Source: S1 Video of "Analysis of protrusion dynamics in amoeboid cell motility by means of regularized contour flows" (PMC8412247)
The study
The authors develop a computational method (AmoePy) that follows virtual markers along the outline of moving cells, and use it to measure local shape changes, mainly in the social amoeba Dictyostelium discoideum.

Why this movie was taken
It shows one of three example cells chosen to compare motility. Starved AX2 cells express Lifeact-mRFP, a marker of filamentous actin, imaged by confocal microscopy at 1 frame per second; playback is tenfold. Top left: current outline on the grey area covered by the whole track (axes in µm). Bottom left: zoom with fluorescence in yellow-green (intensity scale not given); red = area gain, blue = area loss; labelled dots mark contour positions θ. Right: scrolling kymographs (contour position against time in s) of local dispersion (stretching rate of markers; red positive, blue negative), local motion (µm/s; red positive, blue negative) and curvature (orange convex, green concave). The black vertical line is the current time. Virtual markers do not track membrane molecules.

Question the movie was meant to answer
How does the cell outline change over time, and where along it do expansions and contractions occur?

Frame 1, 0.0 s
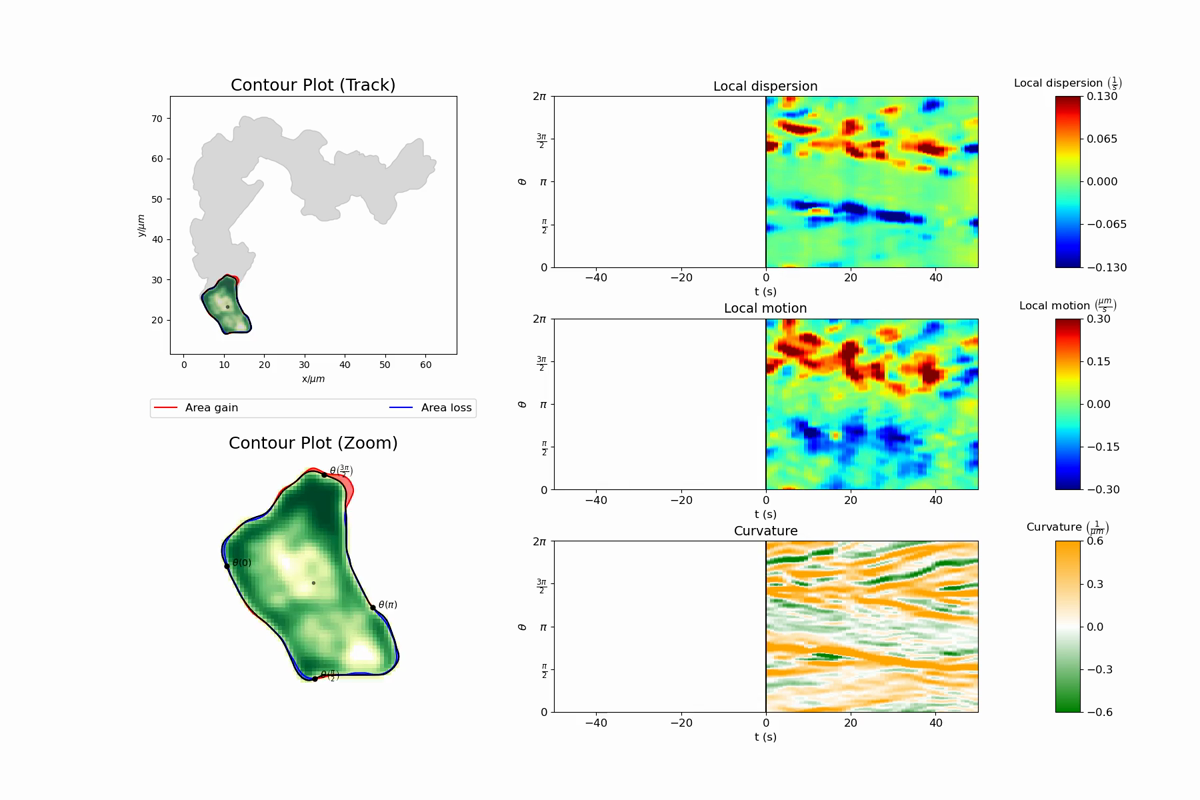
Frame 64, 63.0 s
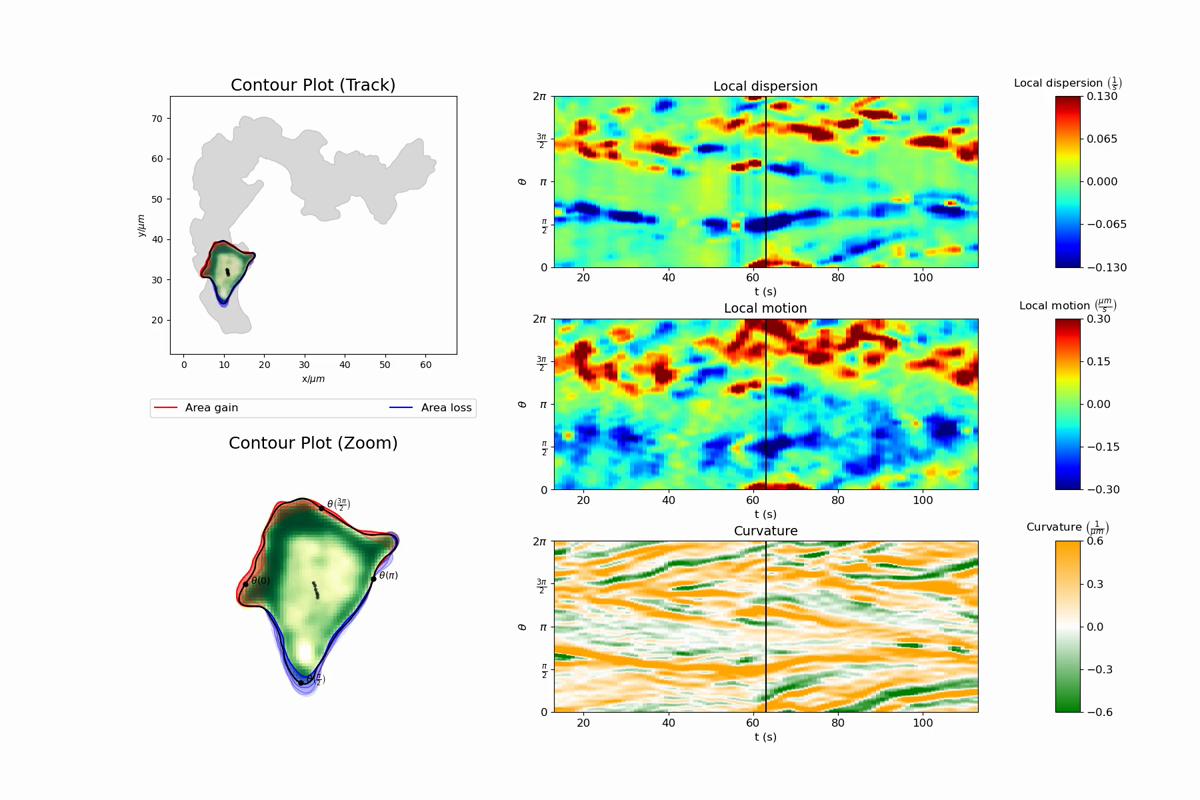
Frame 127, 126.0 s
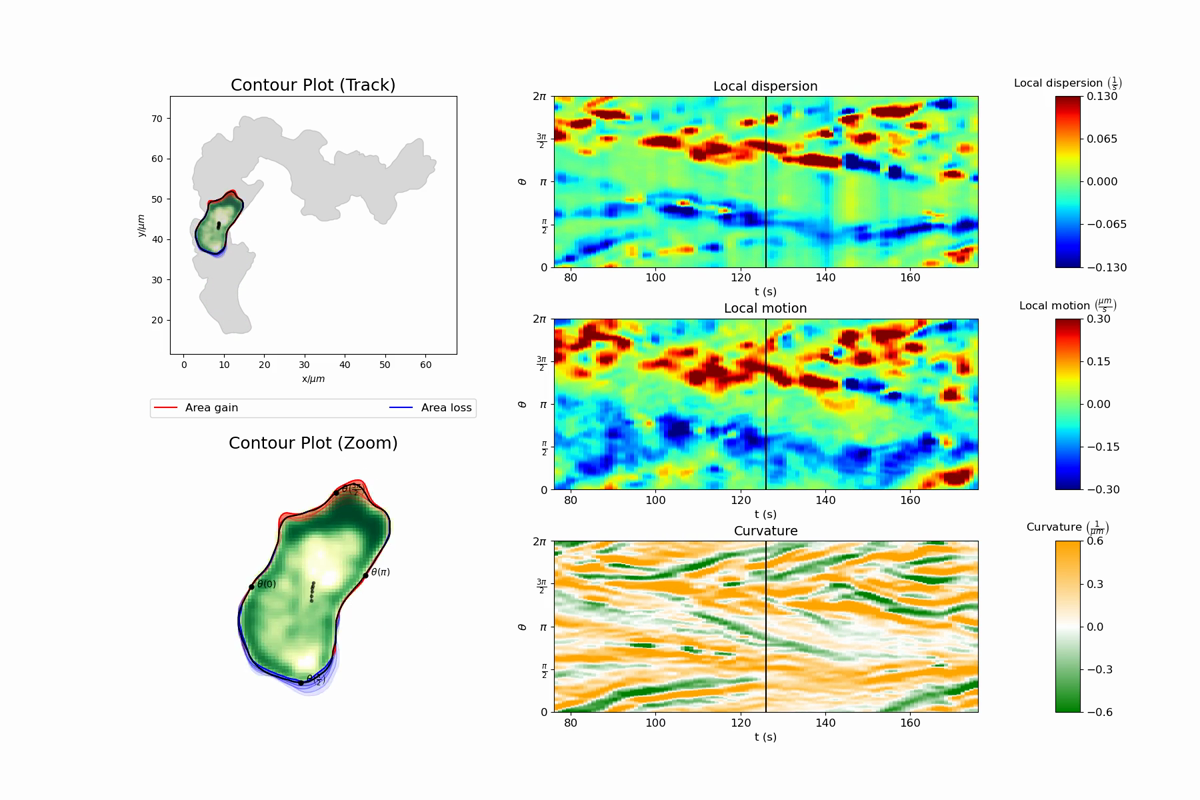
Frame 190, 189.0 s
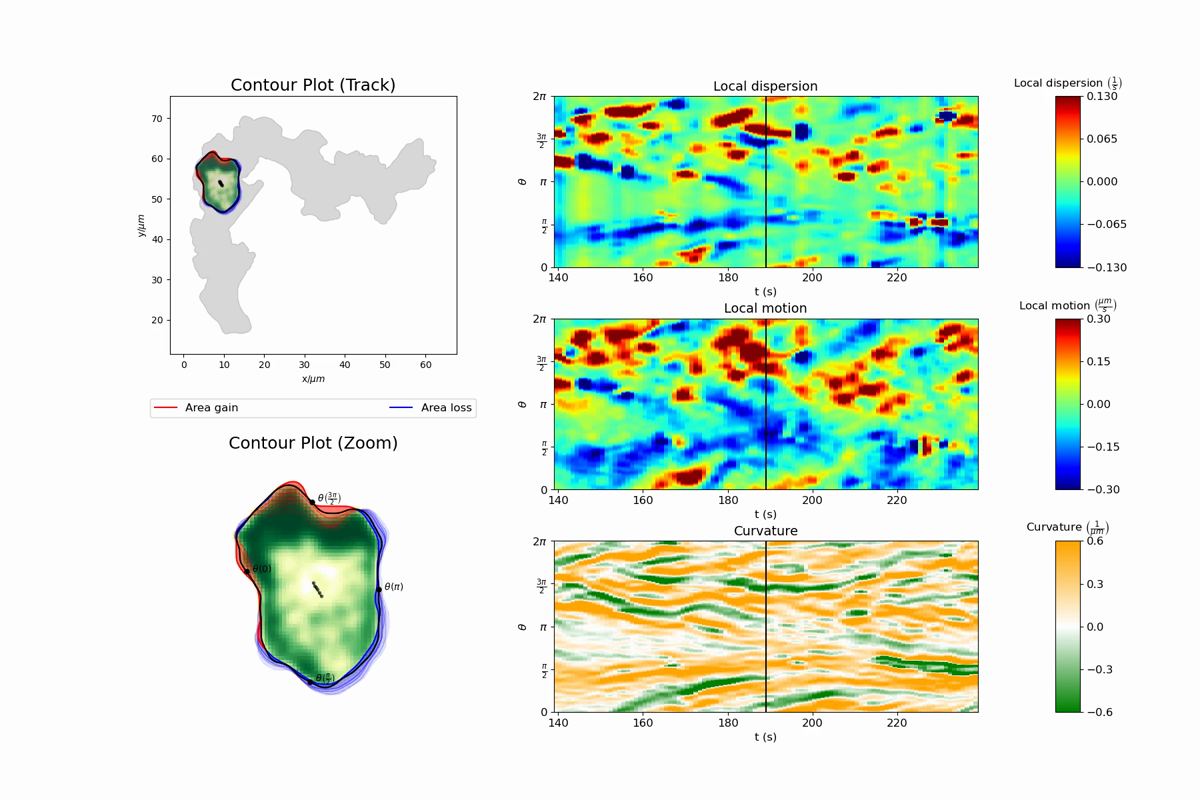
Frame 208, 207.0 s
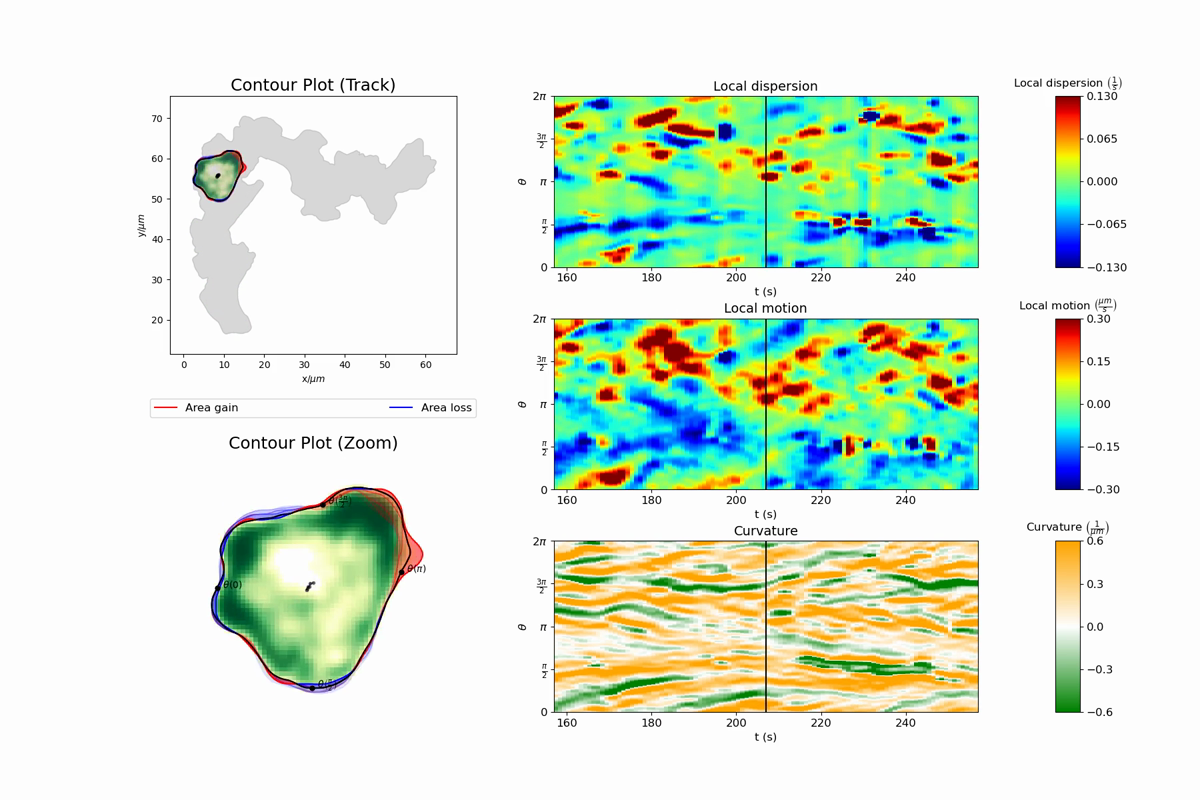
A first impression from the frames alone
F-actin density follows protrusion by several seconds more than it predicts it. Seen and measured in the earlier summary: dense edges usually move outward, but density matches motion about 5 s earlier better than later motion. Edges that begin pale also protrude (288 and 376 s) and fill with F-actin as they grow. Inference: Lifeact intensity may report accumulated filaments, with the initiating step being weakly labelled new actin, upstream activation or local pressure. Lifeact's bias against some actin structures and outline smoothing could contribute to the lag.

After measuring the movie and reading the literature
Actin build-up trails edge motion by seconds
In two crawling amoebae, the labelled actin about one micrometre behind the edge is best matched to how that edge moved five to six seconds earlier; this may simply be actin laid down during the advance and then lingering, but a real delay was not ruled out.

The decisive tests cannot be run on these movies: there is no membrane marker, second probe or turnover measurement. What follows settles the timing in two cells, not its cause.

Actin polymerisation largely drives an amoeba's advancing edge, so does dense actin come before an advance or after it? The reader said after, by about 5 s. That holds in 2 of 2 testable cells. One trap came first: the movie paints recently gained and lost area in red and blue, and the tint reads as dense actin. With tint and fluorescence separated, density 1.0-1.6 um behind the S1 edge matches motion 5 s earlier best (r 0.55, bootstrap -5 to -3 s), in 8 of 8 time blocks and after slow trends are removed. S2 gives -6 s (-8 to -5) at r 0.28, also in 8 of 8 blocks. S3 is saturated.

Meaning is less certain. A sum of past assembly minus loss always trails its rate. A fading sum of edge speed fits density better than any single delay in both cells (0.68 against 0.55; 0.35 against 0.28), and without any delay it peaks 3 to 6 s late. This favours accumulated, lingering filaments, at about 60%. But the sum has a free parameter, slow polarity may help it, and I did not compare it with a delayed model. A geometric control explains only 1-2 s at 1.0-1.3 um. S2 rims are slightly paler at fast edges, which S1 rims are not. A true delay of a few seconds therefore remains open, at about 25%.

As a general rule, pale beginnings are not supported: about 13 of 63 scored S1 onsets and 24 of 93 in S2 began below the cell mean. In S1 density rose after about 49 of 63 onsets; in S2 after only 52 of 93, so S2 onsets do not show the order. Aligning on intensity rises gave no clean order either, and in S2 speed peaked later. Of four edge sites measured at the reader's two times, two began clearly pale; the main 287 s lobe was already dense. Blebs refilled by cortex are known in this organism under agarose, but blebbing was not tested here.

The parts of the source paper I read use fluorescence only to find the outline; several figures and supplements stayed unopened. The nearest opened paper correlates F-actin with Dictyostelium shape, every 6 s. What remains new is a 1-s lag against edge speed in two cells: a sound, mostly expected case of a known kind.

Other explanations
1. True assembly delay of a few seconds (the reader's idea, with actin activation or pressure first): about 25%, alone or added to memory. For: S1 half-rise +3 s; geometry falls short of -5 s; S2 rim dip. Against as a general rule: about 13 of 63 scored S1 onsets (21%) and 24 of 93 S2 onsets (26%) began below the cell mean; pre-onset mean 0.76 against 0.56 (S1), 0.90 against 0.86 (S2).
2. Bulges or blebs refilled by cortex: about 10% as the main cause, possible for the pale minority. New cortex re-forms at the displaced membrane within seconds in blebs. No actin scar established here; no membrane marker, so not testable.
3. Overlay tint: real for uncorrected colour, excluded as cause of the decoded lag.
4. Image out of step with contour: unlikely. The rim profile does not move between still and fast-advancing S1 edges; fast-retracting edges do differ (0.49 against 0.39 at 3 px), about 1 px, well short of a full frame.
5. Fixed-depth geometry: contributes 1-4 s depending on depth and assumed memory.
6. Lifeact bias or binding delay: not testable with one probe.

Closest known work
Nearest opened: PMC2581918 (passages): Dictyostelium, ABD-GFP every 6 s, F-actin cross-correlated with cell SHAPE amplitude; F-actin sits in extended regions. Same organism and type of analysis. Left as new here: edge SPEED at 1 s, giving a 5-6 s lag in two cells.
PMC5923236 (passages): time-lag correlation and onset alignment of edge velocity with actin, Arp3 and VASP in lamellipodia; same analysis, different cells, slower scale.
PMC6375592 (passages): Dictyostelium blebs under agarose, edge first and cortex re-forms in seconds; like the pale starts, different setting.
PMC7725310 (passages): pseudopod start/stop kinetics, no matching lag in what I read. PMC4766498 (passages): Lifeact and fibroblast edges, no such lag seen. PMC10817190: abstract only.
From memory, unchecked: Danuser and colleagues on actin assembly peaking after edge velocity.

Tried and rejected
Uncorrected darkness: carries the overlay. Outer 0.5 um: pinned by segmentation and the drawn line; decoded intensity there correlates negatively with motion at lag 0 (-0.06 S1, -0.24 S2). S3: saturated. Intensity-onset events went partly against the claim: in S1 (140) speed peaks at +1 s (0.036 um/s), not before; in S2 (56) speed climbs from -0.10 before to about 0.01 at onset and peaks at +18 s; no clean order. Geometric control at short memory and shallow depth is degenerate (r about 0 or undefined), so not used. Single-lag and integral fits were not repeated with a delay term.

